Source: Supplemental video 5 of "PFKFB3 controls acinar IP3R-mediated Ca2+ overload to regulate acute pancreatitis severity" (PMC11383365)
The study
The authors use mouse models of acute pancreatitis, including an alcohol-related one induced with palmitoleic acid (POA) and ethanol, to test what the glycolytic regulator PFKFB3 does in pancreatic acinar cells.

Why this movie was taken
It is one of six in vivo two-photon movies of mouse pancreas. The calcium probe Fluo-4 (green, brighter when free calcium rises) was infused backwards into the main pancreatic duct 20 min beforehand; POA or its ethyl ester (POAEE) was then injected locally for 20 s. The set compares mice given DMSO vehicle, mice given the PFKFB3 kinase inhibitor KAN0438757 (25 mg/kg, 1 h before) and pancreas-specific Pfkfb3 knockout mice. The caption gives only the number; by order this may be POAEE with the inhibitor, but stimulus and group are not confirmed. Single panel, one channel, 40 frames. Acquisition was 2 frames/s, but the interval between movie frames is not stated. No clock, label or scale bar is visible in the first and last frames.

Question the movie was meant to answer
Does the Fluo-4 signal in the pancreas change over the recording, and if so when and where?

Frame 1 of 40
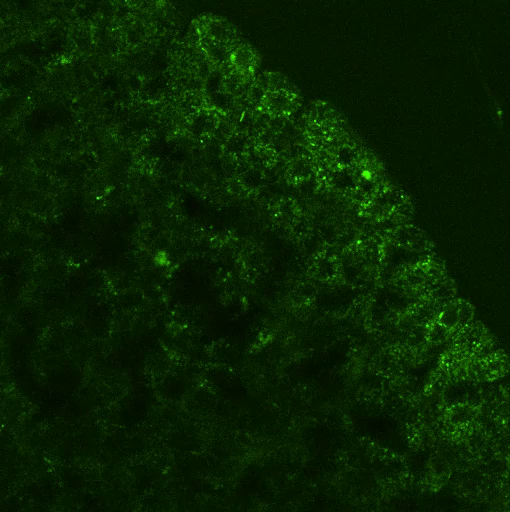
The tissue is living exocrine pancreas: acinar cells packed into rounded acini, which form the scalloped margin of this lobule, each draining into a small lumen. Normally, acetylcholine or cholecystokinin makes acinar cells release calcium from the endoplasmic reticulum in brief spikes near the apical pole, triggering zymogen granule exocytosis; ATP-driven pumps then clear it. In other work, POA and POAEE turn these spikes into a sustained rise by emptying stores, opening store-operated entry and impairing mitochondrial ATP supply, which leads to premature trypsinogen activation and necrosis. PFKFB3 makes fructose-2,6-bisphosphate, which drives glycolysis, so the experiment asks whether its activity shapes that calcium overload.

Here the acini look intact and mostly quiet, with low, grainy Fluo-4 signal and no cell or acinus uniformly lit. Marginal cells are brighter than the interior, but uneven dye loading or focal depth could explain that as easily as higher calcium. Dark rounded areas inside some cells are probably nuclei or poorly loaded regions. The fine puncta probably reflect dye trapped in organelles or autofluorescence, and a few short bright streaks between cells could be lumens retaining infused dye. A single frame cannot show calcium dynamics or whether injection has happened, so this is only the starting reference.

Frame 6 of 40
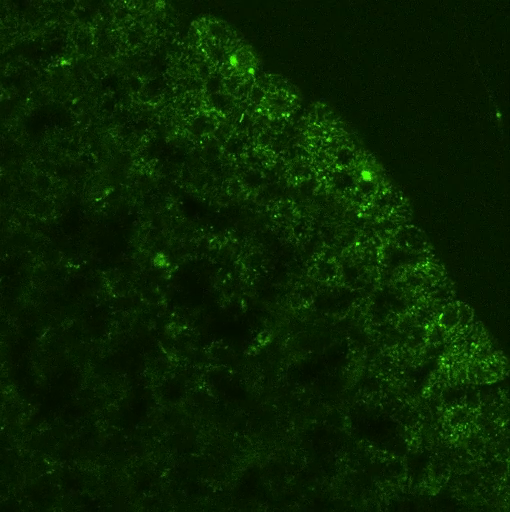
The acinar cells stay at their resting calcium level over these frames. No cell or acinus brightens as a whole, no signal builds at apical poles, and no wave passes from one acinus to its neighbours, which gap junctions could carry. Endoplasmic reticulum pumps and plasma-membrane calcium pumps are probably still holding cytosolic calcium low, so either the stimulus has not yet acted on these cells or they are not yet responding.

The one modest change is in a few compact bodies in the marginal acini, which look somewhat larger and brighter, while the cytoplasm around them does not follow. The lobule shifts slightly at the same time, so a small focal change could explain this; local dye accumulation or calcium rise in a damaged cell or compartment is possible but unproven. The short streak between acini persists, which fits dye held in a lumen better than a brief calcium spike.

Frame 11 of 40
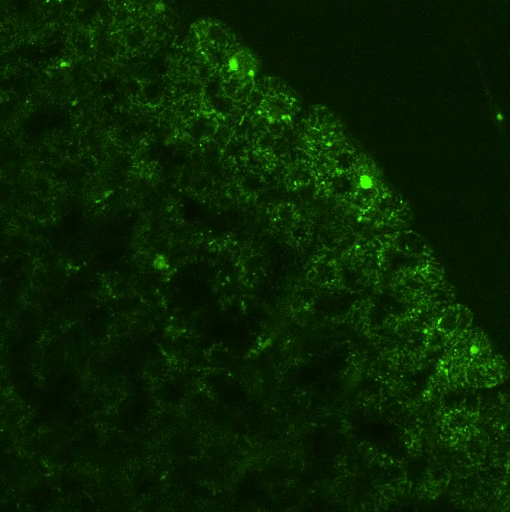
Most acinar cells still hold low, grainy Fluo-4 signal, but single sites at the lobule edge are beginning to change. A compact bright body appears in a previously quiet marginal acinus near the far end from about frame 7 and keeps growing to frame 11. The bodies in the mid-margin and upper acini enlarge over the same frames. In the upper acinus the cell beside its body also turns more evenly bright, up by about a third from its starting level at frame 11, which is the first hint of a rise in the cytoplasm. These signals last and build, whereas physiological apical spikes rise and fall.

Each body is smaller than or about the size of the dark, presumed nuclear areas. One possibility is a nucleus or swollen compartment in a cell losing calcium control, since Fluo-4 often brightens in nuclei when calcium overloads a cell. Dye pooling in a lumen or vacuole is also possible, and could leak into the cell around it. The lobule moves as the far-end body appears, so a structure entering focus could explain its onset, though not its later growth.

No wave crosses between acini, and the deeper tissue barely changes, so widespread overload is not evident.

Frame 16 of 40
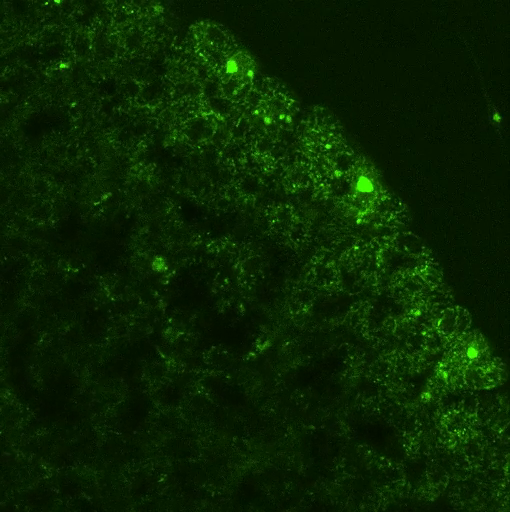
More sites in the marginal acini are now gaining lasting Fluo-4 signal, and in two acini it is spreading beyond the bodies. The three large bodies, in the upper, mid-margin and far-end acini, enlarge steadily without fading. Small rounded bodies also stand out in neighbouring acini by about frame 14, developing from faint puncta or previously dim areas. Similar growth at several separate sites, with little change in nearby texture, weakens focal drift as the sole explanation.

The cytoplasm inward of the mid-margin body brightens from about frame 12 and is roughly 40% above its starting level by frame 16, and the upper acinus keeps a similar rise. The dark space just outside the lobule does not brighten with them, so glare from the bodies is unlikely to explain the halo. A slow cytosolic calcium rise fits, with release and entry probably exceeding what the pumps remove; dye leaking from a vacuole would look similar. The far-end acinus shows only a weak halo so far.

Slow, one-way growth does not fit physiological apical spikes. The bodies themselves could be swelling compartments, nuclei or dye-filled lumens; in other work, inducers of pancreatitis make acinar cells form large endocytic vacuoles (PMC6023832). Fluo-4 alone cannot separate these.

No wave links the acini and deeper tissue changes little, so the response is still concentrated at the margin.

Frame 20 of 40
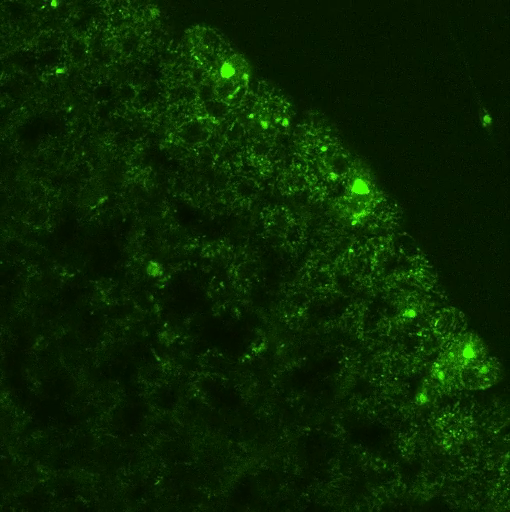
The far-end marginal acinus now joins the upper and mid-margin ones, as Fluo-4 signal spreads beyond its compact body into the surrounding cytoplasm. The cell around the body turns from grainy to more evenly bright, reaching about one and a half times its starting level by frame 20, and a second body emerges in the adjoining cell. A cytosolic calcium rise is likely, probably because entry and store release are outpacing the pumps, though dye leaking from a ruptured compartment could look similar. The halo around the mid-margin body continues to strengthen, so at least three separate acini now share this pattern.

A different pattern appears in the upper acinus, where a short, straight rod sharpens from a faint trace around frame 18 and then persists. Its shape fits a narrow lumen or a canaliculus between cells, so some of the bright structures may be dye in secretory spaces rather than calcium inside cells. Drift into focus could contribute.

A cluster beside the mid-margin body and a spot in an acinus nearer the far end also brighten gradually. Deeper tissue gains only a faint, even signal and no wave crosses the lobule, so the strong response is still patchy and marginal.

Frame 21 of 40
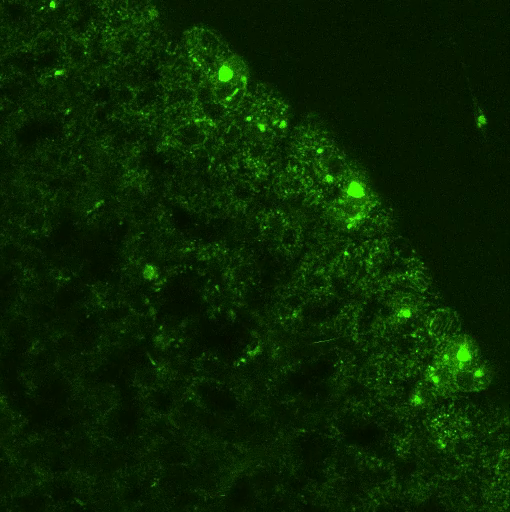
The far-end acinus keeps its raised Fluo-4 signal, and its compact bodies continue to build. The main body is slightly larger, and the one in the adjoining cell is brighter and more sharply defined, while the cytoplasm around them stays diffusely bright without a clear further rise. This persistence fits a sustained calcium elevation better than a brief secretory spike, although one frame step is little evidence.

In the adjoining cell, the bright body sits beside a dark rounded area that is probably the nucleus. That makes a nuclear calcium signal less likely for this body and favours a vacuole, a lumen or another dye-filled compartment. The rod in the upper acinus is also more continuous, as expected of a narrow lumen or canaliculus, though the lobule shifts more at this step than before, so focus could contribute.

Deeper acini show no step of their own beyond the faint background rise, and no wave spreads, so the strong response is still confined to individual marginal sites.

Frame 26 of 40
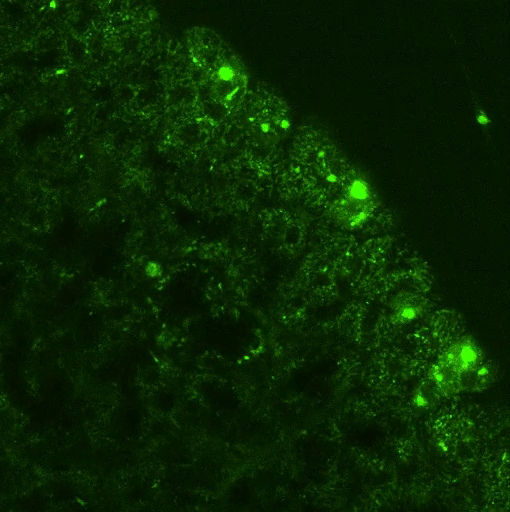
Another marginal acinus, the one just before the far-end site, now seems to be joining those that are losing tight calcium control. From about frame 24 its cytoplasm becomes diffusely brighter close around the compact body, and this weak halo persists to frame 26. Bodies appearing first and diffuse signal following repeats the mid-margin and far-end sequence. Probably calcium release or entry is exceeding pump capacity in these cells, although dye leaking from a vacuole or lumen, or light spreading from the body itself, could add to the halo.

The far-end acinus keeps its raised signal, with its main body larger and its cytoplasm still brightening, so there is no sign of recovery. Beside the mid-margin body, the loose cluster consolidates into a short rod, which suits dye in a lumen or canaliculus, while the halo there also persists. The upper body no longer grows and looks slightly smaller. Quiet cells at the lobule edge dim for the same few frames, so a focal shift probably explains this pause better than recovery.

This acinus lies between the mid-margin and far-end sites yet responds after both, and no wave links them, which favours cell-by-cell failure over coordinated signalling. Deeper acini show only the faint, even rise.

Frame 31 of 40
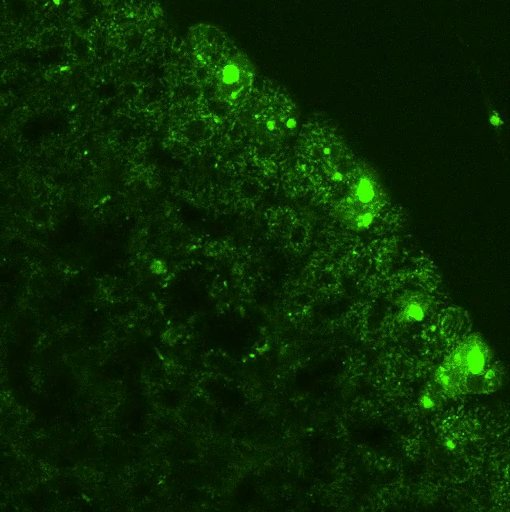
The two acini nearest the far end move further into sustained Fluo-4 elevation, with no recovery. In the far-end acinus the main body lengthens and the surrounding cytoplasm becomes brighter and more even, to about two and a half times its starting level, so calcium is probably still outpacing the pumps. In its neighbour, body and halo both strengthen and the halo widens from about frame 27, making a cytosolic rise more likely, although leaked dye or glare from the body remains possible. The mid-margin acinus follows the same course around its two bodies.

The dark area beside the far-end adjoining cell's body stays dark while signal around it roughly doubles its contrast. A cell-wide calcium rise should reach a nucleus through its pores, so the area may be a vacuole, or the diffuse signal may lie in organelles or neighbouring cells rather than in that cell's free cytosol.

Beside the mid-margin body, the short rod becomes a rounded body by about frame 29, as if a lumen were dilating or a vacuole filling. The upper rod shortens, so tilt or focus may contribute. The upper body is larger again, so its earlier shrinkage was probably focal.

Deeper acini show no bright cytoplasm and no wave spreads.

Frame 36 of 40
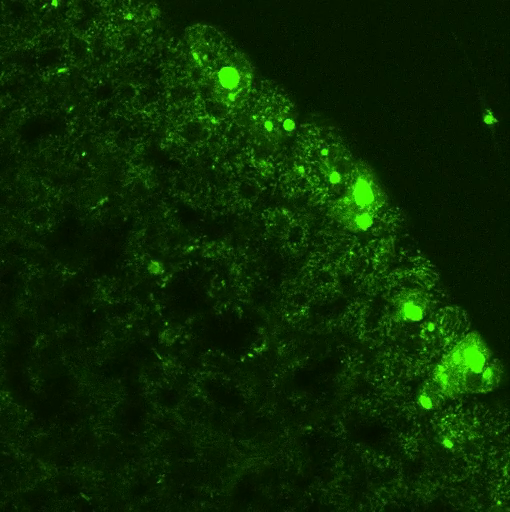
The far-end acinus goes deeper into sustained Fluo-4 elevation. Its cytoplasm brightens gradually until the main body's edge blends into it, with no fall to suggest that pumps are regaining control. Calcium entry and release probably still exceed clearance, although dye escaping from the body would look similar.

The dark area there stays sharply dark as the surrounding signal rises. Free calcium and small dyes normally enter nuclei, which points to a dye-free vacuole. Against that, the area was already present before the diffuse rise and is close in size to the dark, presumed nuclear areas of quiet acini, so a nucleus remains possible if much of the signal comes from dye inside organelles.

The acinus next to the far-end one also worsens: its halo spreads outward from the body and becomes clearly brighter from about frame 34, repeating the far-end course with a delay. The mid-margin halo strengthens too.

Elsewhere along the margin, the upper body and several small bodies grow and become rounder, and the second mid-margin body smooths its irregular outline. Rounding fits fluid-filled vacuoles or dilating lumens, though saturated signal can exaggerate size. The upper rod shrinks to a spot, perhaps through focal drift.

Deeper acini keep only a faint, even rise, and no wave spreads.

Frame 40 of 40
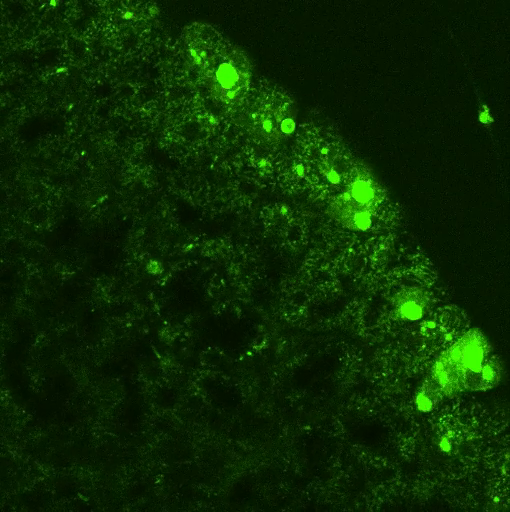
The marginal acini end the recording still moving toward sustained Fluo-4 elevation. In the far-end acinus, the main body expands, the cytoplasm is about three times its starting level and the adjoining cell's body becomes larger and rounder, so pumps show no sign of regaining control. Its dark area persists, partly crowded by the growing body. The mid-margin halo levels off at its high value rather than falling.

New spots join late: one between this acinus and its neighbour, and others inside the margin, strengthening over the last frames. The response is therefore recruiting additional sites, though drift into focus may help. By frames 39–40, one rounded upper-margin body shows a bright rim around a dimmer core, which fits a vacuole with dye-poor contents, although a nucleus with a dim nucleolus is possible.

Overall, Fluo-4 signal rises slowly: a few bodies grow from the first frames, new ones appear from about frame 7, and the cytoplasm of a few acini follows from about frame 11. Deeper tissue gains a faint, even signal, roughly half above its start, without bright cytoplasm or a wave. That background rise could be a small calcium increase, dye redistribution or focus. The marginal pattern could reflect limited stimulus access or protection by the inhibitor, but the movie alone cannot decide.

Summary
Pancreatic acinar cells normally release calcium in brief apical spikes that trigger enzyme secretion, and ATP-driven pumps then clear it. In other work, POA and fatty acid ethyl esters such as POAEE make the rise sustained, while falling ATP weakens clearance (PMC8289871, PMC4112447). PFKFB3 promotes glycolysis, hence the interest in whether it shapes this overload.

In this movie, most acini start quiet, with grainy Fluo-4 signal and a few compact bright bodies. The upper and mid-margin bodies grow from the first frames, and a new one appears in the far-end marginal acinus from about frame 7. More bodies develop along the margin by about frame 14. Diffuse signal then spreads through the cytoplasm of separate acini in turn: the upper one by frame 11, the mid-margin one from about frame 12, the far-end one from about frame 15, and the far-end one's neighbour from about frame 24. The far-end cytoplasm ends about three times its starting level. No wave or clear recovery appears. Deeper tissue gains only a faint, even signal. Pump failure is a plausible cause, but vacuoles or lumens collecting dye could explain many bodies. Real time is unknown.

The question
Yes, Fluo-4 signal rises, gradually and mostly at the lobule margin. Compact bodies grow from the start and multiply by about frame 14. Diffuse cytoplasmic signal follows from about frame 11, becoming strongest in the far-end acinus (frames 15–40); deeper tissue rises by roughly half from a very low level. Comparing frames 1, 21 and 40 shows this well.

The movie answers when and where clearly, but only partly whether calcium itself rose. Dye accumulation, leakage, drift and saturation remain possible, and the injection moment is not identifiable. In the same set, videos 1, 2 and 4 show the same growing bodies, more extensively than here, while videos 3 and 6 show almost none over the same number of frames. Imaging alone therefore probably does not create the bodies. With stimulus and group unconfirmed and one field per video, this still cannot show an effect of POAEE, the inhibitor or PFKFB3.

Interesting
1. Compact bodies precede diffuse signal in the mid-margin acinus, at the far end and in its neighbour. Vacuoles or blocked lumens might fill before cytosolic control fails; in isolated acinar cells, endocytic vacuoles depend on calcium entry (PMC4303308) and can rupture into the cytosol (PMC6023832), so either direction is possible. The order is fairly sure, the identity uncertain. Nuclear and membrane labels, a luminal dextran and a genetically encoded cytosolic calcium sensor would separate these.

2. A small body on a thin strand outside the lobule also grows and brightens between frames 1 and 40. It could be a stromal or immune cell responding, or a structure accumulating dye, so the rise may not be acinar-specific. I am confident of the growth, though focus may contribute; identity is a guess. Cell-type reporters and a vehicle-injected control would test this.

3. Deeper tissue brightens faintly and evenly while the space outside the lobule does not. A small calcium rise shared by many cells is possible, but dye redistribution or a slow focal change would look the same; confidence in the rise is moderate, in its cause low. A calcium-insensitive dye and repeated z-stacks would help.

